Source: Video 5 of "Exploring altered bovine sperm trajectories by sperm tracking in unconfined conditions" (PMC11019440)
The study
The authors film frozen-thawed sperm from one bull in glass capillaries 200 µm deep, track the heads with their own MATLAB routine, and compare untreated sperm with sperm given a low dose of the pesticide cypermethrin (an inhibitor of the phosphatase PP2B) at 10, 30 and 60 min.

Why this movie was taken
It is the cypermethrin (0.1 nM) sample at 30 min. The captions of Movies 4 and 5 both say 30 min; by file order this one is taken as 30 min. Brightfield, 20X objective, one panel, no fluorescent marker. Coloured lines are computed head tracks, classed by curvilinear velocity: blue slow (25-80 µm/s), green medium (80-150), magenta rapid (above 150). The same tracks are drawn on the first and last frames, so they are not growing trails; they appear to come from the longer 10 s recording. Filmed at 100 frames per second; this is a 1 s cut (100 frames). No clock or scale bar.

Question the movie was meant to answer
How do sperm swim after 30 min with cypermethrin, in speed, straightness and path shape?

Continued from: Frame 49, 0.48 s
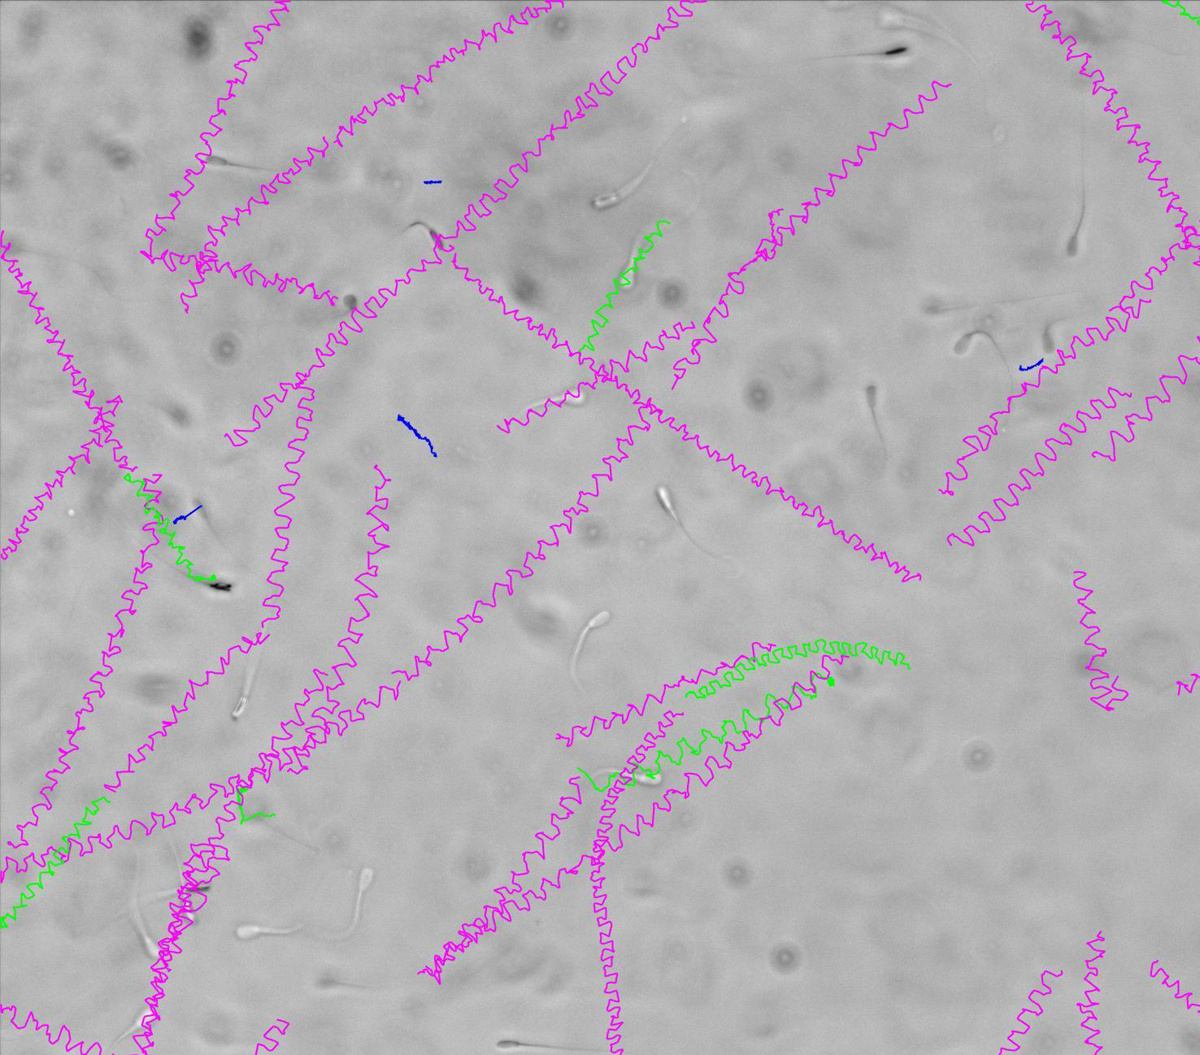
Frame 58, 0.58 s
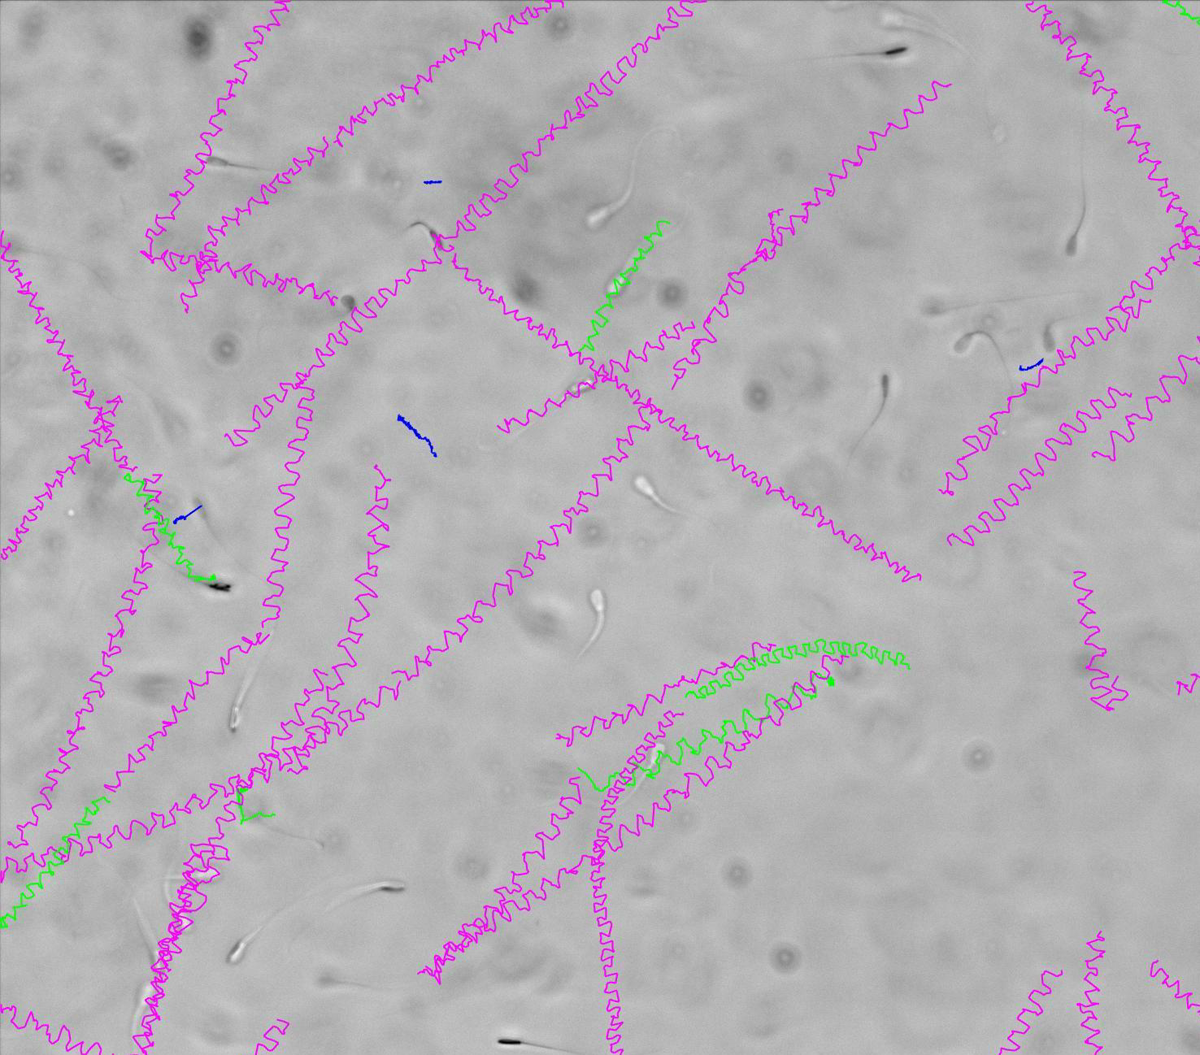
The flagella keep reversing their bends, and the heads swing and turn with each stroke. The sperm below the mid-field one goes from broad at 0.51 s to narrow and dark at 0.53 s, then broad again at 0.57 s, now tilted the other way with its tail bowed oppositely. At 0.57 s its posture matches the one seen at 0.43 s, so its full swing cycle takes about 140 ms. It gains about a head length. The mid-field sperm gains about two-thirds, so both keep up steady progress despite the swinging.

The lower-left pair swing sharply: one head goes from upright to nearly level, the other from nearly level to steep. Such wide yaw probably reflects strong sideways flagellar forces, though hyperactivation would need sustained asymmetric beating. Their tails line up or overlap again, so lingering contact cannot be excluded.

A stationary sperm near the bottom turns its pale, broad head edge-on from about 0.50 s, so it darkens sharply while staying in place; this suggests a live cell held to the glass, or one passively tilted. Other stationary cells remain unchanged.

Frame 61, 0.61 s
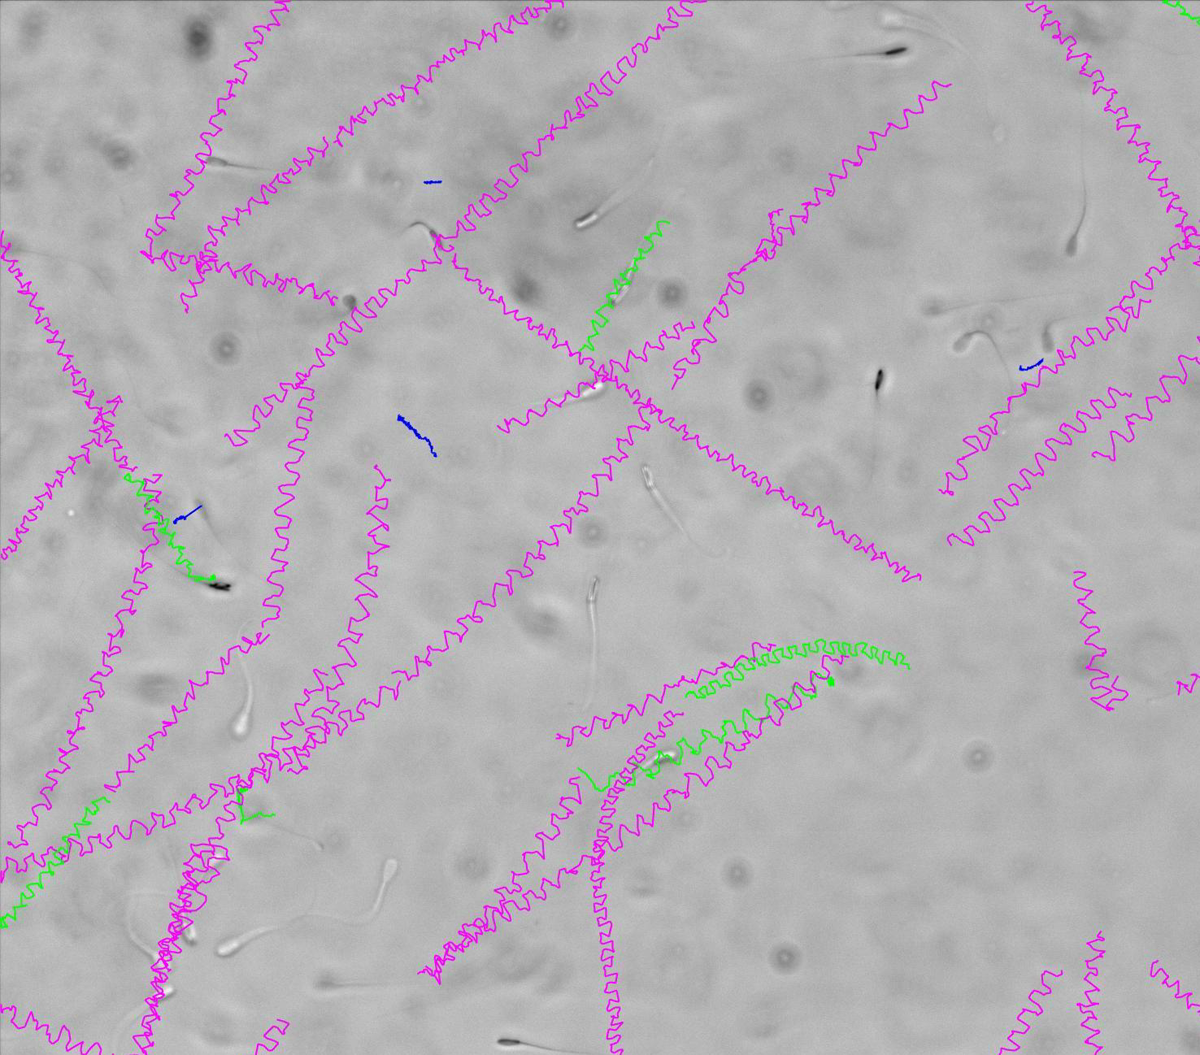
The motile sperm pass through linked changes in head aspect and tail shape. Within 30 ms the uppermost of the motile group, the mid-field sperm and the one below it each go from a broad head with a bowed tail to a narrow head with a nearly straight tail. If a flagellum beats mainly near the plane of its flat head, a rolling cell would show its bend face-on and hide it edge-on, so this fits rolling. A rocking head caught as the bend reverses would look similar. The link is not fixed: the right-hand cell of the lower-left pair is broad with a nearly straight tail at 0.59 s.

That pair's sharp swings now reverse, as the right-hand head returns from level to steep and the left-hand one from steep to nearly level. They are therefore not lasting changes of course, which argues against sustained one-sided bending. Their tails still align or overlap, so contact remains unresolved.

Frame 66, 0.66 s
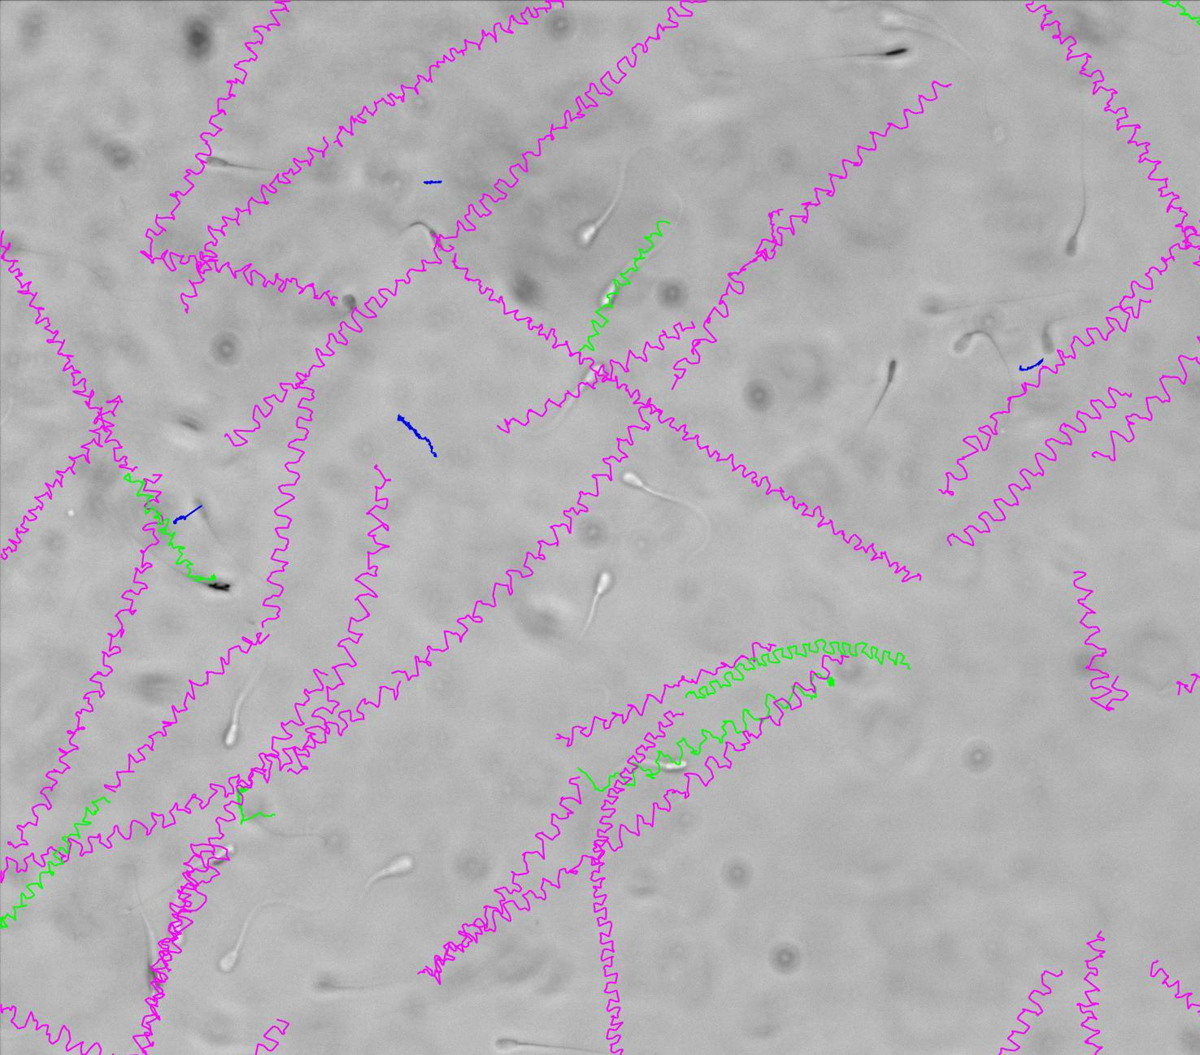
The motile sperm have turned from edge-on back to face-on while their flagella bend again. The uppermost of the motile group broadens by about 0.63 s and stays broad to 0.66 s, yet its head keeps tilting and its tail bows, so side-to-side yaw continues without a visible change in head aspect. The mid-field sperm also broadens and swings to nearly level by 0.65 s, with its tail curved to one side, and gains about two-thirds of a head length.

The right-hand swimmer goes from narrow to broad to narrow in about 40-50 ms, gaining roughly half a head length. A blurred far-left cell flashes dark again at 0.62 and 0.66 s. If these are rolls, a full turn takes about 80-100 ms in these two cells.

The lower-left pair swing back again, the right-hand head still short of level at 0.66 s, so its swing cycle is longer than 80 ms. Roughly one yaw cycle per roll is plausible, but not shown. Their tails now diverge, again favouring a passing encounter. The stationary sperm near the bottom turns its head back from edge-on to broad and pale by 0.65 s; other stationary cells remain unchanged.

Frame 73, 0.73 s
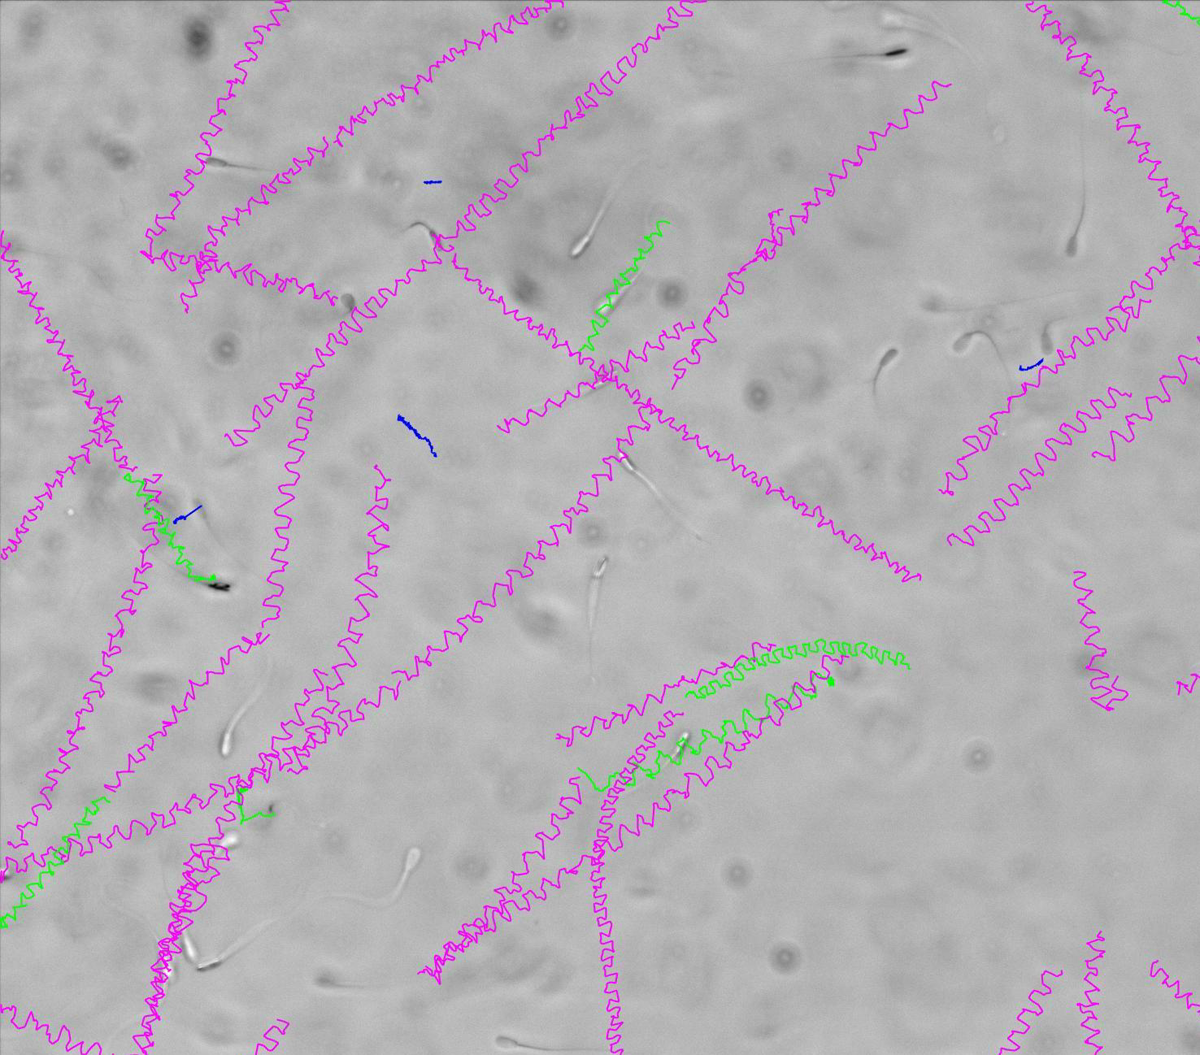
The motile sperm keep turning and yawing, and several now show similar rhythms. The mid-field sperm and the one below it both turn narrow near 0.67 s, broaden with bowed tails, then narrow again by 0.72-0.73 s. If these are opposite edge-on views, a full roll takes about 100-120 ms, a little longer than my earlier range. Their matching phases are probably coincidence, since the left-hand swimmer stays broad until about 0.68 s and turns narrow only near 0.71 s. The lower cell's head also tilts to the other side by 0.69 s and partly back, consistent with two-sided bending. These cells gain about half a head length, so net progress stays modest.

Of the lower-left pair, the right-hand sperm swings level, then steep again. The left-hand one reaches another cell, their bodies forming a V by 0.73 s; this could be contact or overlap in depth. No hyperactivated thrashing is evident. Most stationary cells remain unchanged, though the one near the bottom that had turned edge-on now curves its tail, more evidence that it is not wholly inert.

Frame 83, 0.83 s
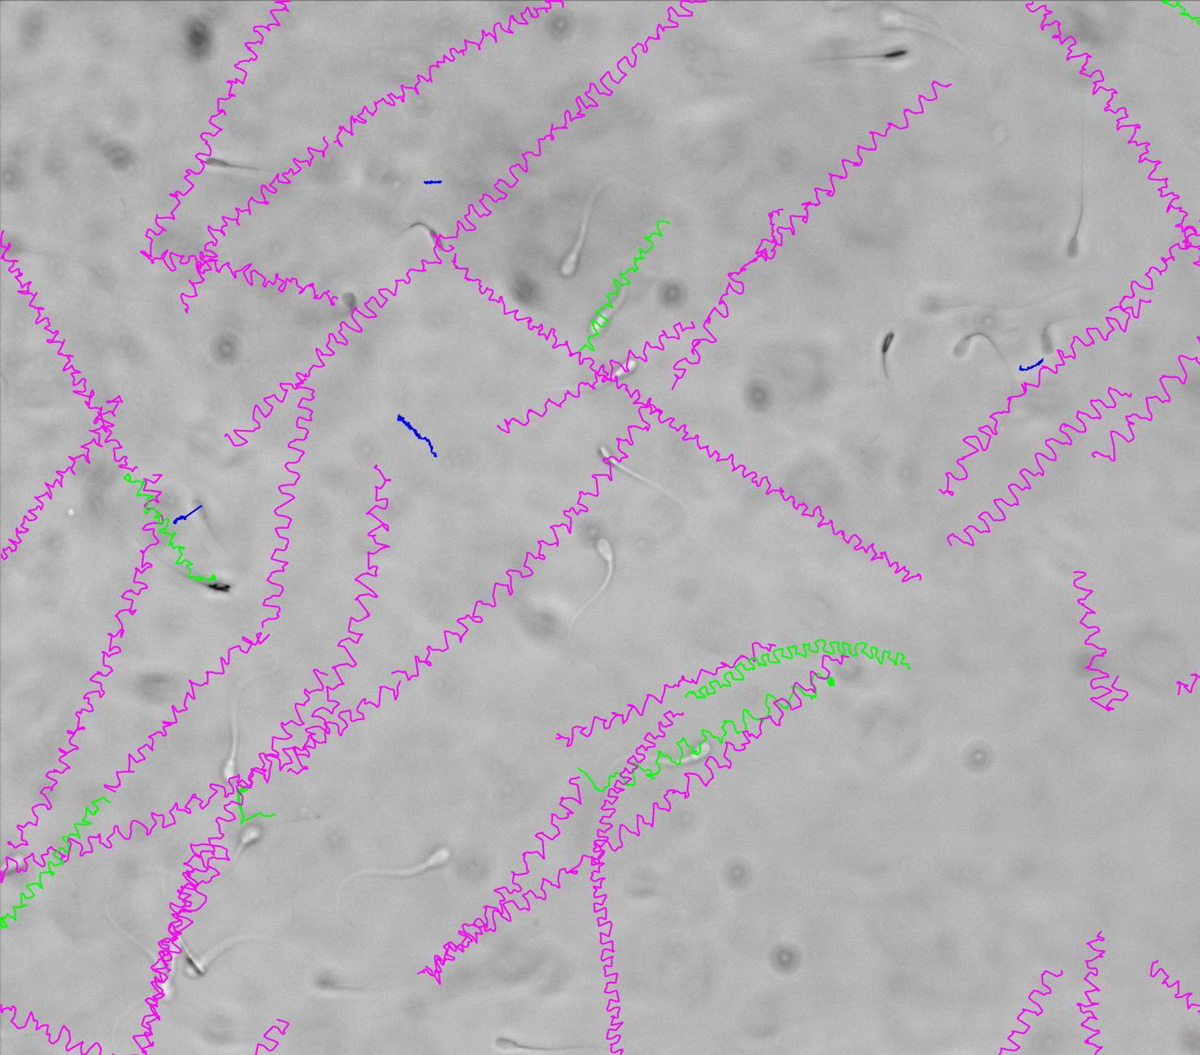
The motile sperm keep rolling or rocking at their own rates while covering little ground. The left-hand swimmer is narrow until about 0.73 s, narrow again near 0.78 s and narrowing once more at 0.83 s, with broad views between. If these are successive edge-on views some 60 ms apart, a full roll takes about 120 ms, and the cell gains less than a head length. The uppermost sperm of the motile group and the right-hand one of the lower-left pair show narrow views some 50-60 ms apart, but at different phases, supporting each cell's own rhythm. The pair's right-hand sperm also swings from steep at 0.76 s to level by 0.80 s, while advancing roughly a head length.

The left-hand sperm of that pair opens away from its new neighbour by 0.75 s, then swings back to re-form the V by 0.83 s. The V therefore arises from yawing cells close together and is not evidence of fixed adhesion. Just above them, a dark, blurred cell converges with a bright-headed one and then fades, probably passing out of focus. The slowly bending stationary sperm on the right now curves its flagellum to the other side, so it keeps a weak, slow beat in place; the hooked cells beside it remain unchanged.

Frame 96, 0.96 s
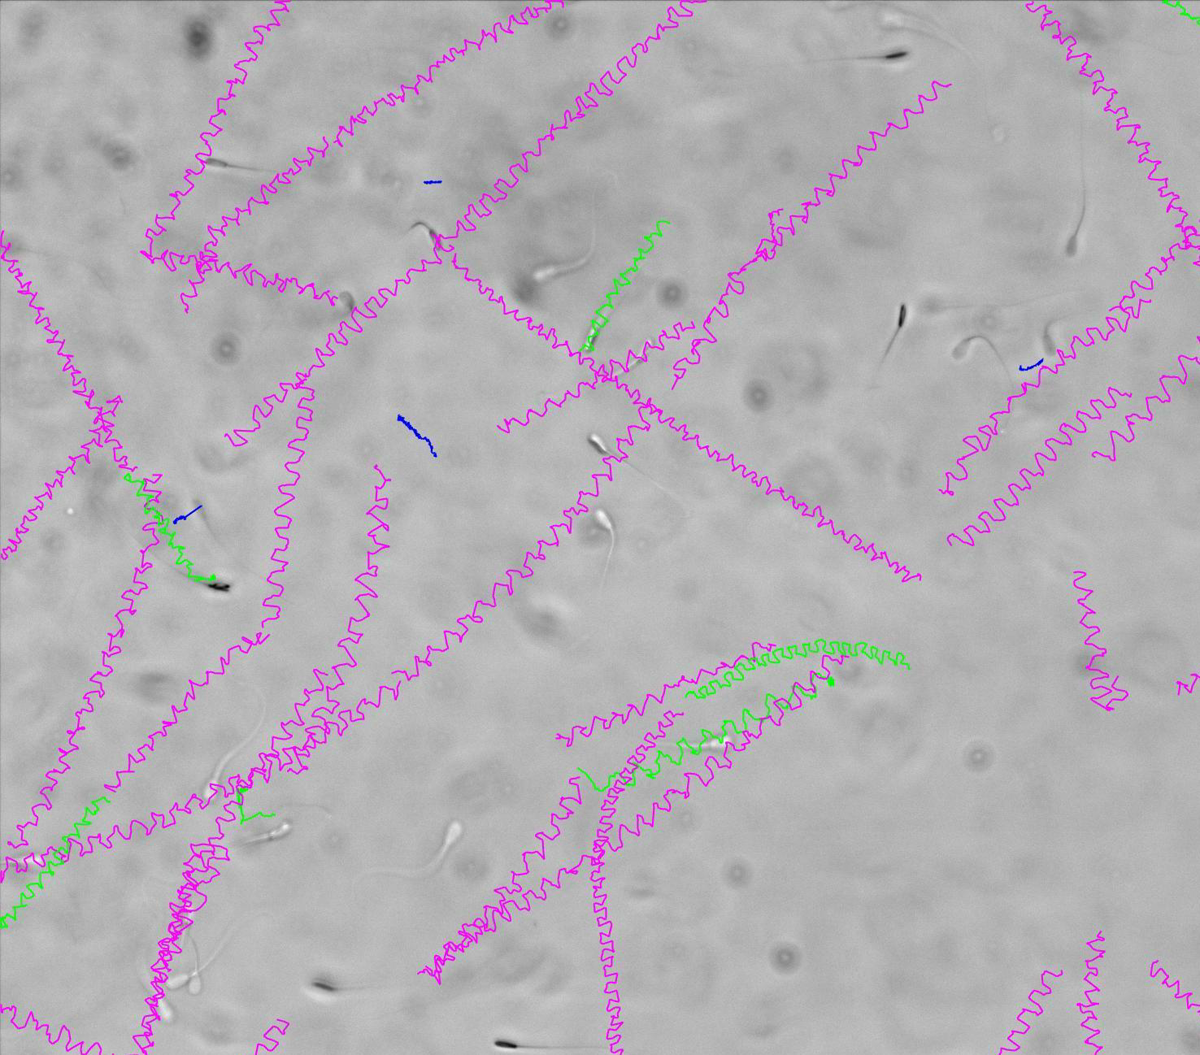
The motile sperm appear to couple yaw to rolling, so alternating sideways forces largely cancel and leave modest forward progress. The sperm below the mid-field one tilts its head to one side, to the other by 0.89 s and back by 0.96 s, gaining about a head length; narrow views near 0.87 and 0.92 s fall within that one swing cycle. The lower-centre sperm likewise swings from steep to level and back to steep, with narrow views at the same times. Two edge-on views per yaw cycle support one yaw cycle per roll in these cells, although rocking remains possible. The right-hand swimmer darkens about every 40-45 ms, suggesting an 85-90 ms roll.

The lower-left V becomes a crossing near 0.92 s, further weakening fixed adhesion. Two cells near the bottom darken while barely moving, so staying in place need not mean immotile.

Overall, this second shows progressive, rolling swimmers beside stationary cells, without clear hyperactivation; a cypermethrin effect still requires the untreated comparison.

